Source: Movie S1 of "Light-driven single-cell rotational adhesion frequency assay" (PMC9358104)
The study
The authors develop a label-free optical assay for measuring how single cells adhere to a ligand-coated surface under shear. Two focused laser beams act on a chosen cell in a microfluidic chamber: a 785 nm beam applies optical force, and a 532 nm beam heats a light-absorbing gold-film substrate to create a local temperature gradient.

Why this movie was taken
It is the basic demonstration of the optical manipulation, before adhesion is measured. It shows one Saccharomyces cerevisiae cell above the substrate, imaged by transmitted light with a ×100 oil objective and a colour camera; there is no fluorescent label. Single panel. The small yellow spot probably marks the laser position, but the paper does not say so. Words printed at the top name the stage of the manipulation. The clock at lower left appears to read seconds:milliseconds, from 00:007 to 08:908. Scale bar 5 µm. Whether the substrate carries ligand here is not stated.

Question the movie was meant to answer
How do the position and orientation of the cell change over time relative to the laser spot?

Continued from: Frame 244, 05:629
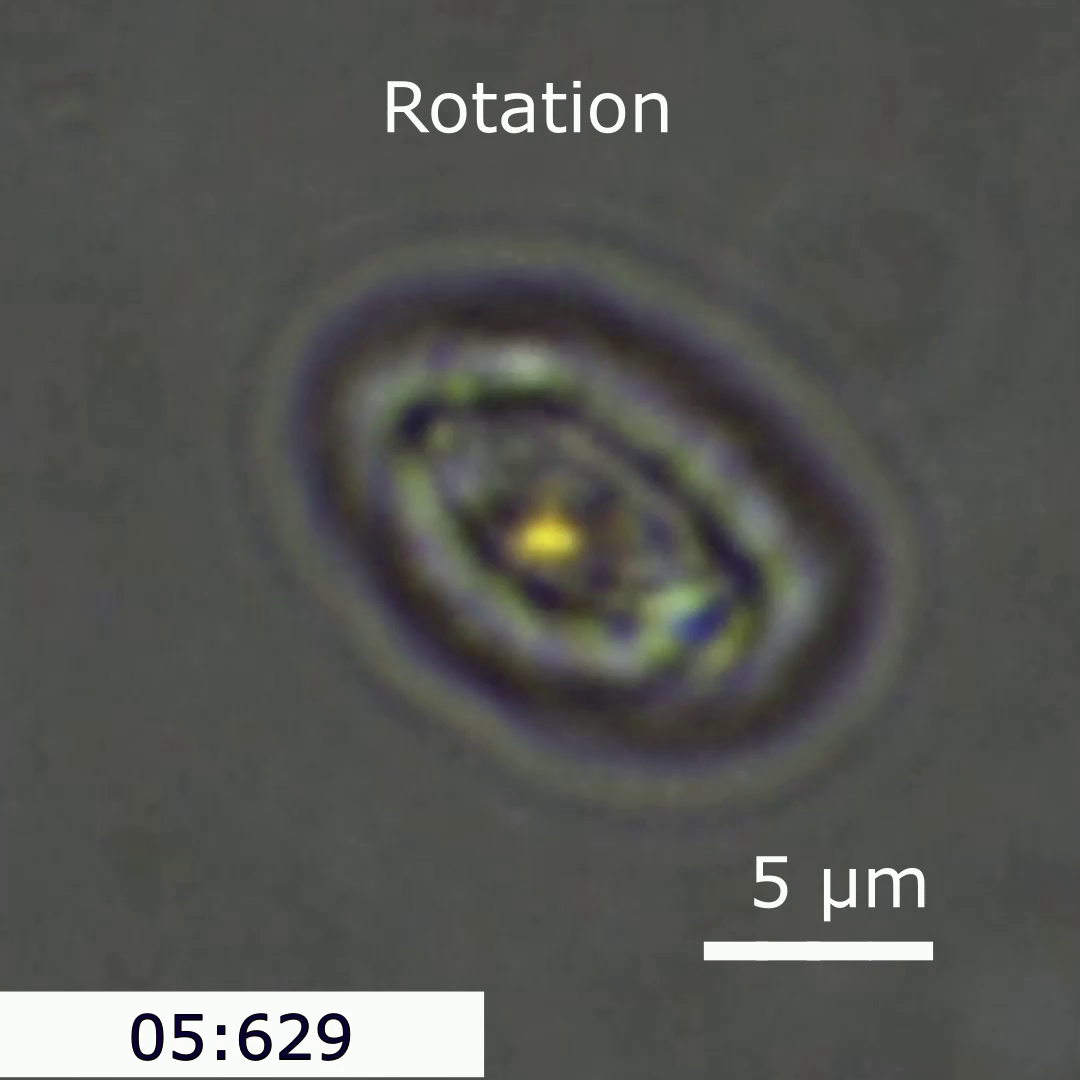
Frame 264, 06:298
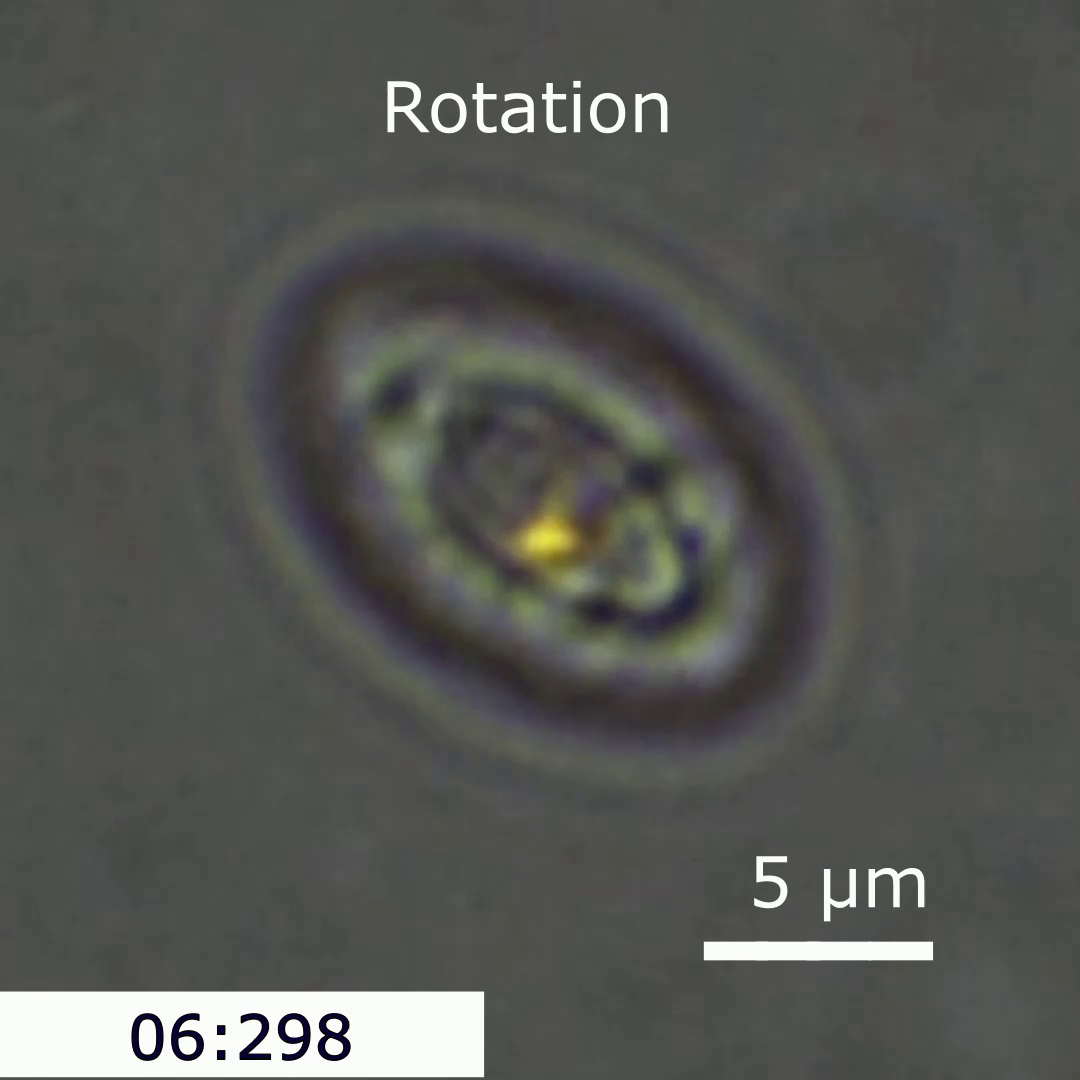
The yeast cell completes another turn about its long axis at nearly the same rate, as expected if a steady torque is balanced by viscous drag. The internal boundary notches the flank away from the presumed laser spot by 5.96–6.06 s and spans the width near one end at 6.30 s, both roughly a second after the last pass. This recurrence strengthens full turns over rocking or refocusing.

A bright inclusion with a dark cap flares on the far flank at 6.06 s and is lost by 6.20 s, as one does at this point of every turn. It is probably a lipid droplet carried through focus. The boundary now sets off a small rounded compartment, which fits a bud neck but could still be a vacuole edge.

The cell's centre also slides about 1.2 µm lengthwise, fastest in the last 0.1 s, passing the spot yet ending about 1 µm away. The same slide came one turn earlier, so it may be linked to the roll. The trap confines the cell loosely along its axis. The long axis turns about 3° further, then swings back by 8°.

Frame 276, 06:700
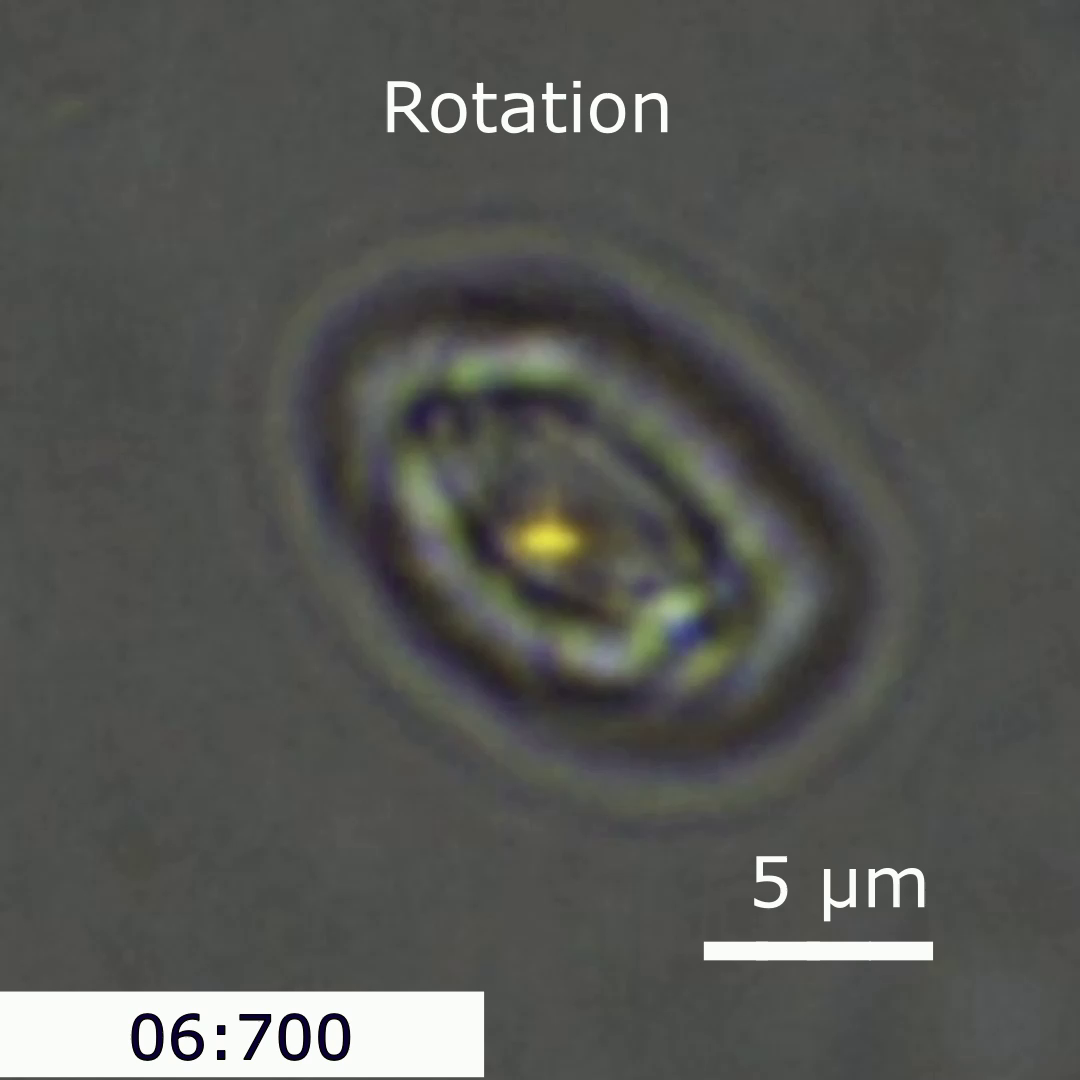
The yeast cell finishes another roll while the trap draws it back lengthwise. The small compartment at one end shifts from mid-width toward the spot-side flank by 6.43–6.50 s. There it appears as a bright and dark edge beside a second contour, and by 6.70 s a broad, smoother inner oval has returned. Both stages come about a second after their counterparts in the last pass, so the roll rate has held, as a steady torque against viscous drag predicts. The distorted flank fits an off-axis bud, but a vacuole seen edge-on remains possible.

The cell's centre moves about 1.1 µm along its axis, nearly all of it after 6.43 s at roughly 4 µm/s, largely reversing the previous slide and ending slightly past the presumed laser spot's level. That return indicates a restoring pull. The cell made the same return one turn earlier, so an uneven body probably shifts the balance point as it rolls, though two cycles are few. A sideways offset near 0.9 µm persists, and the long axis turns only a few degrees.

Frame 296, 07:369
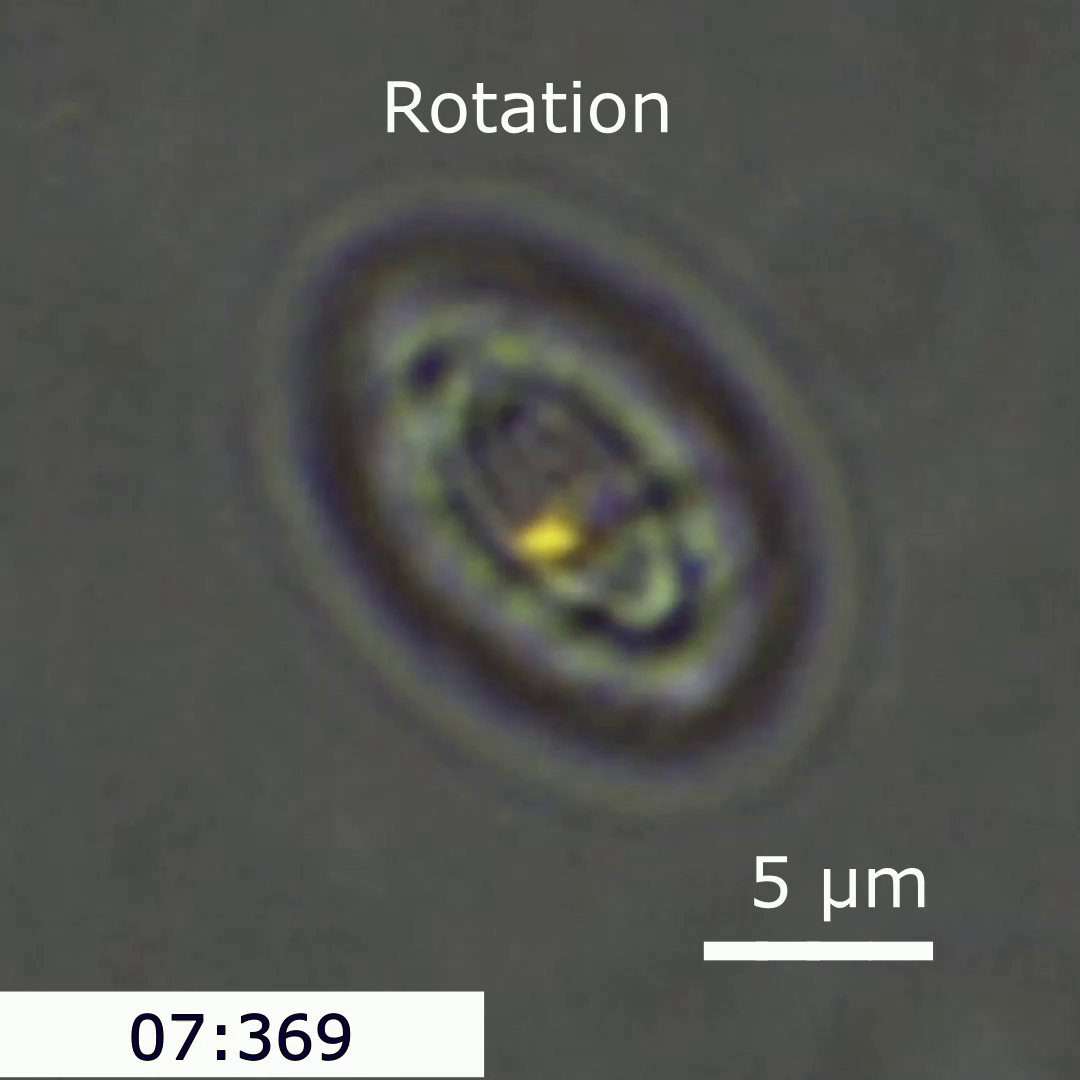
The yeast cell keeps spinning about its long axis, and its wobble now looks tied to the roll. The internal boundary notches the flank away from the presumed laser spot by 6.93–7.13 s and cuts across the body near one end by 7.37 s. A bright, dark-capped inclusion flares on that same flank at 7.13 s. Each comes about 1.07 s after its counterpart in the last pass, so the period holds and full turns are further supported.

In the last quarter second the cell's centre slides about 0.85 µm lengthwise, matching the excursion at this phase of the previous two turns. That recurrence strengthens the idea that an uneven body, perhaps with an off-axis bud, shifts the balance point as it rolls, though three cycles remain few.

The long axis also swings about 12–15° in plane, mostly after 7.03 s, so in-plane turning has become strong again. The outline keeps its length: the cell still lies roughly flat. The broader rim at 7.37 s was also there at this phase of the last two turns, so it belongs to the roll, perhaps with a small rise and fall once per turn.

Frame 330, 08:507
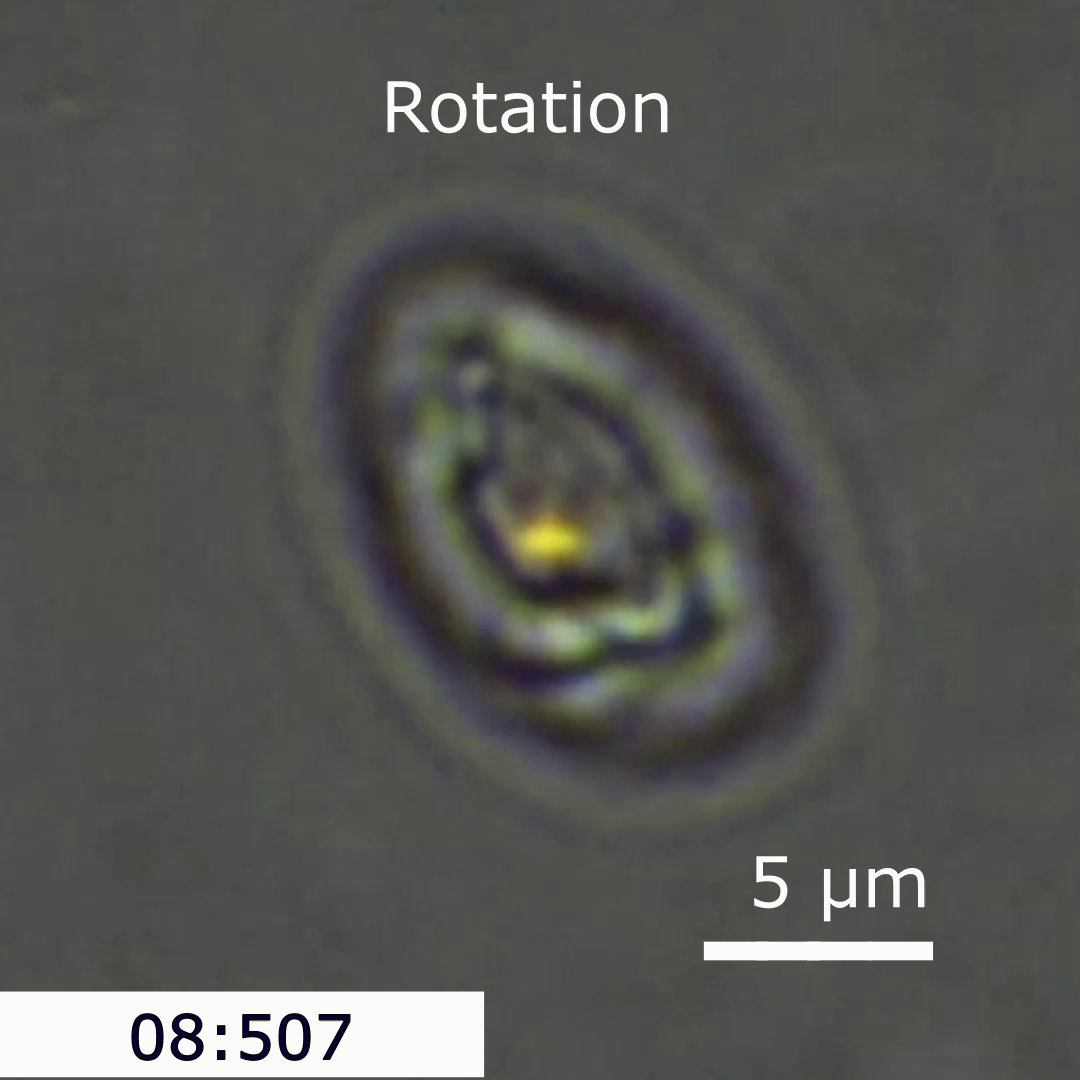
The yeast cell completes another full turn about its long axis, as a steady torque balanced by viscous drag predicts. The internal boundary crosses to the spot-side flank by 7.57 s, and a smoother oval face follows. A notch and bright inclusion mark the opposite flank at 8.14 s, then the boundary spans one end again at 8.31 s. By 8.51 s the cell closely repeats its 7.57 s appearance, about 0.94 s later, so this turn may be slightly faster than the last. Passes since about 3.1 s average close to 1.05 s. Such ordered recurrence is hard to explain by refocusing or organelle movement.

The cell's lengthwise shuttle is weaker in this turn. Its centre comes back only about halfway by 8.0 s, then reaches nearly the same extreme as before at about 8.4 s, staying 0.8–1.1 µm from the spot. The timing still follows the roll, but the size of the slide varies, so other forces must also act along the axis. The long axis rocks by several degrees without a sustained turn. The recurring notched flank still fits a small off-axis bud, though a vacuole edge remains possible.

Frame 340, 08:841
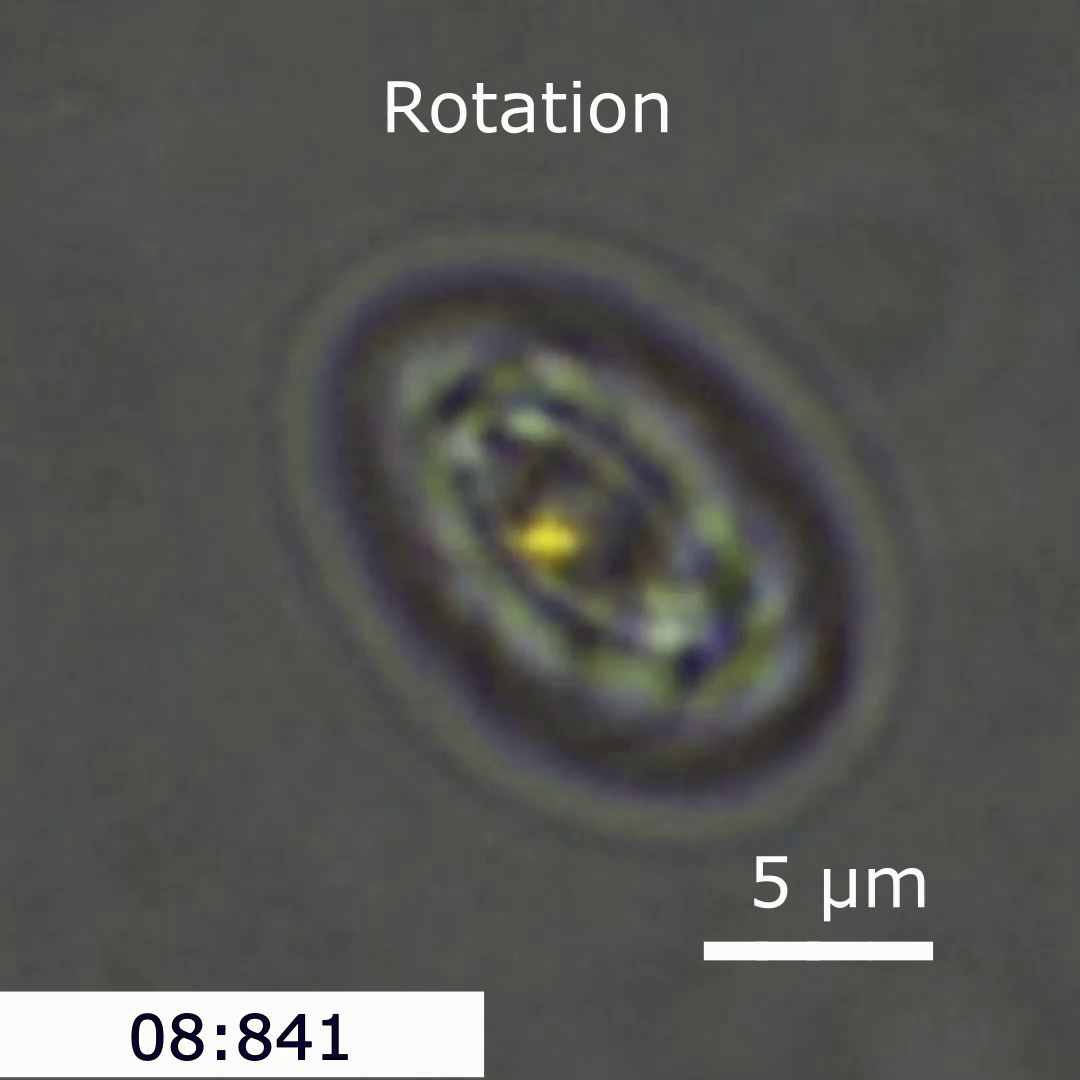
The yeast cell keeps rolling about its long axis and now also pivots in plane, so the torque on it is not purely axial. The compartment boundary withdraws toward one end from 8.51 to about 8.74 s and breaks up. Meanwhile, a notch with a bright patch on the spot-side flank smooths out. By 8.84 s a narrow, nested inner oval with a broad rim has appeared, almost exactly the face the cell showed at 6.83 s, 5.76 s and 4.69 s. The changed rim and contour therefore come from the roll and need no separate change in height.

The long axis swings about 8° in 0.33 s, a few times the expected Brownian turn, so the pivoting is more than the gentle rocking of the last turn.

The centre slides about 0.8 µm lengthwise, as it did at this phase of several earlier turns, yet remains near 1 µm from the presumed laser spot: the cell is still loosely confined along its axis while turning, with no sign of firm adhesion. Whether light or heat-driven flow supplies the torque remains unresolved from these frames.

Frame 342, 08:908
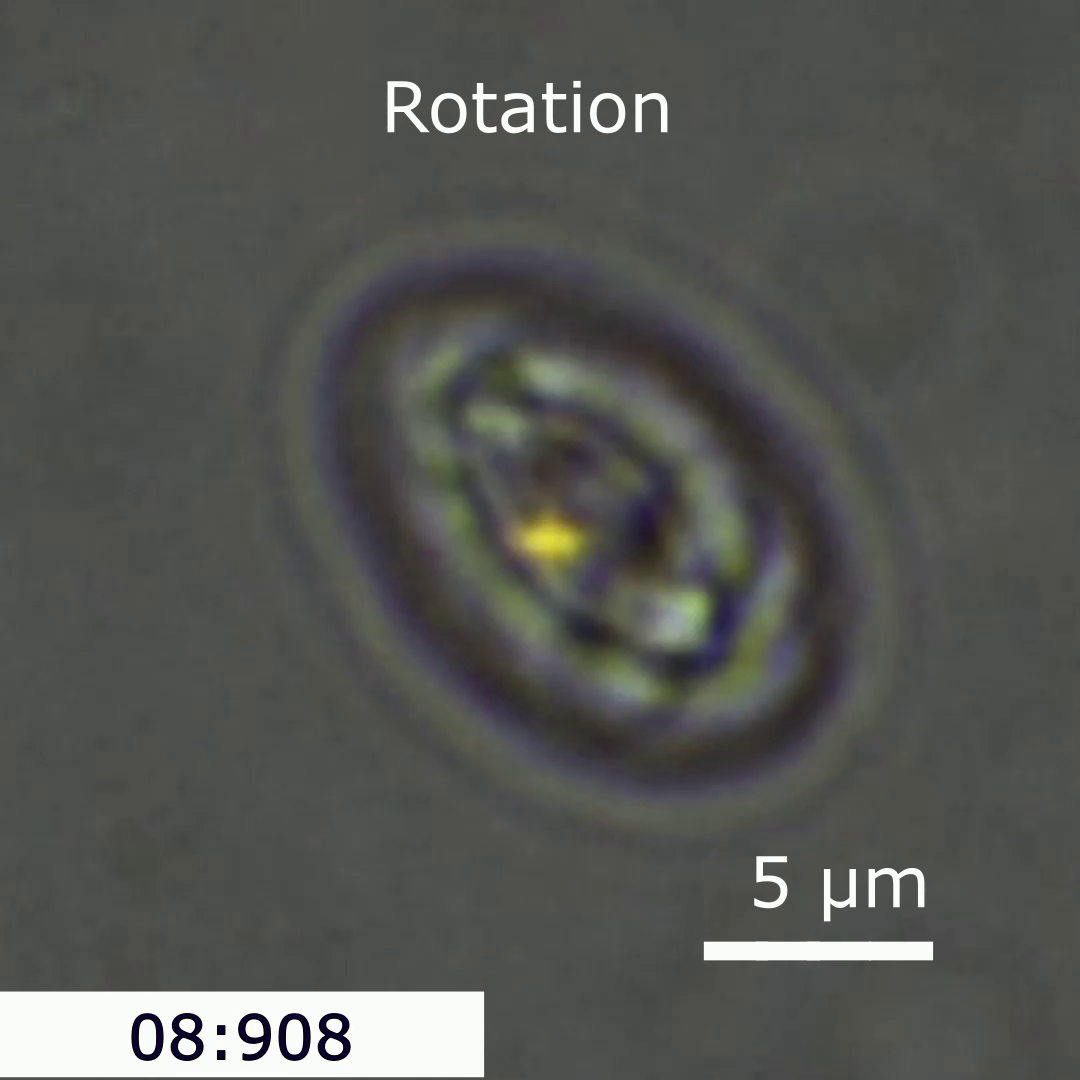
The yeast cell is still rolling in the trap as the movie ends. At about one turn per second, 0.07 s should carry it through roughly 20°. In that time the nested, broken inner contours merge into one sharper, pointed oval, and a bright patch beside a dark edge enlarges near the end farther from the presumed laser spot. That resembles the view I described near 3.7–3.8 s, about five periods earlier, so it fits a sustained roll, though a small height change could add to it. The image repeats before it changes, so the timing within this step is uncertain.

The cell's centre shifts only about 0.2 µm, staying near 0.9 µm from the spot, and its axis barely turns in plane.

Overall, the cell was drawn in from about 5 µm, then rolled while lying flat with irregular in-plane turns. Such free motion implies no firm wall-to-substrate bonds. The movie alone cannot separate optical from heat-driven torque, or confirm a bud.

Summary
A yeast cell cannot swim, so outside forces must drive its directed motion. From 0 to 1.8 s, during "Trapping", the cell closes from about 5 µm to under 2 µm from the presumed laser spot. It starts in halting steps near 1 µm/s and accelerates to about 6 µm/s as the spot overlaps its body, as a short-range optical pull would do; what moves it before that overlap is unclear and may include a stage shift. By about 1.9 s it begins to roll about its long axis, and the label changes to "Rotation" at 2.0 s. The same faces then return in the same order about every 1.06 s to the end, some six and a half turns, as a steady torque balanced by viscous drag predicts. Meanwhile the cell stays held 0.7–1.7 µm off-centre: its sideways offset stays near 0.8 µm while it slides lengthwise by about 1 µm, often once per turn. The long axis also turns irregularly in plane. The outline never shortens by more than about 3%, so the cell lies roughly flat. The translation needs only sub-piconewton forces, and no firm wall-to-substrate bond is evident.

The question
The movie answers this largely. Position is clear: the cell moves from beside the spot (00:007) to overlapping it (01:814), then stays near it without becoming exactly centred (03:554, 06:700, 08:908). In-plane orientation is also clear: relative to its starting direction, the axis has tilted about 37° by 03:554 and nearly 60° at its furthest near 05:9, is at about 52° at 06:700, and ends at about 43°. The roll is inferred from internal contours that recur in one fixed order, which neither refocusing nor rocking would give. The movie does not show which beam supplies the pull or the torque, because there is no single-beam control. In a review of a matching design, the 785 nm gradient force traps the cell and adding 532 nm light rolls it at about 1 Hz through thermo-osmotic flow (PMC9882580), which fits the order and rate seen here.

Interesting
1. A small compartment near one end returns with each roll and distorts one flank. It could be an off-axis bud or a vacuole lobe, and an uneven body of this kind could explain why the lengthwise slide often keeps time with the roll. Confidence is low to moderate. Calcofluor white for the wall and bud neck, with FM4-64 for the vacuole, would decide.

2. The bright inclusion and dark boundaries recur at similar phases, so the organelles seem to turn with the wall without visible lag. This could mean the cytoplasm and tethers couple them tightly, though at this speed even a simple viscous interior should keep up. Confidence is moderate. Tracking BODIPY-stained lipid droplets against a labelled wall during sudden starts and stops would test it.

3. The wall forms no lasting bond during about 9 s. In the same study's direct-adhesion movie, a cell drawn in similarly stops at the spot and keeps the same face for about 3 s without rolling, so a bound cell looks quite different. Here the cell may be held above the surface, the surface may lack ligand, adhesins may be scarce, or the right patch of wall may not yet have met the surface. Confidence is high for free motion, low for the cause. Measuring height, then comparing ligand-coated with bare gold and flocculin-deletion with overexpressing strains, would separate these.

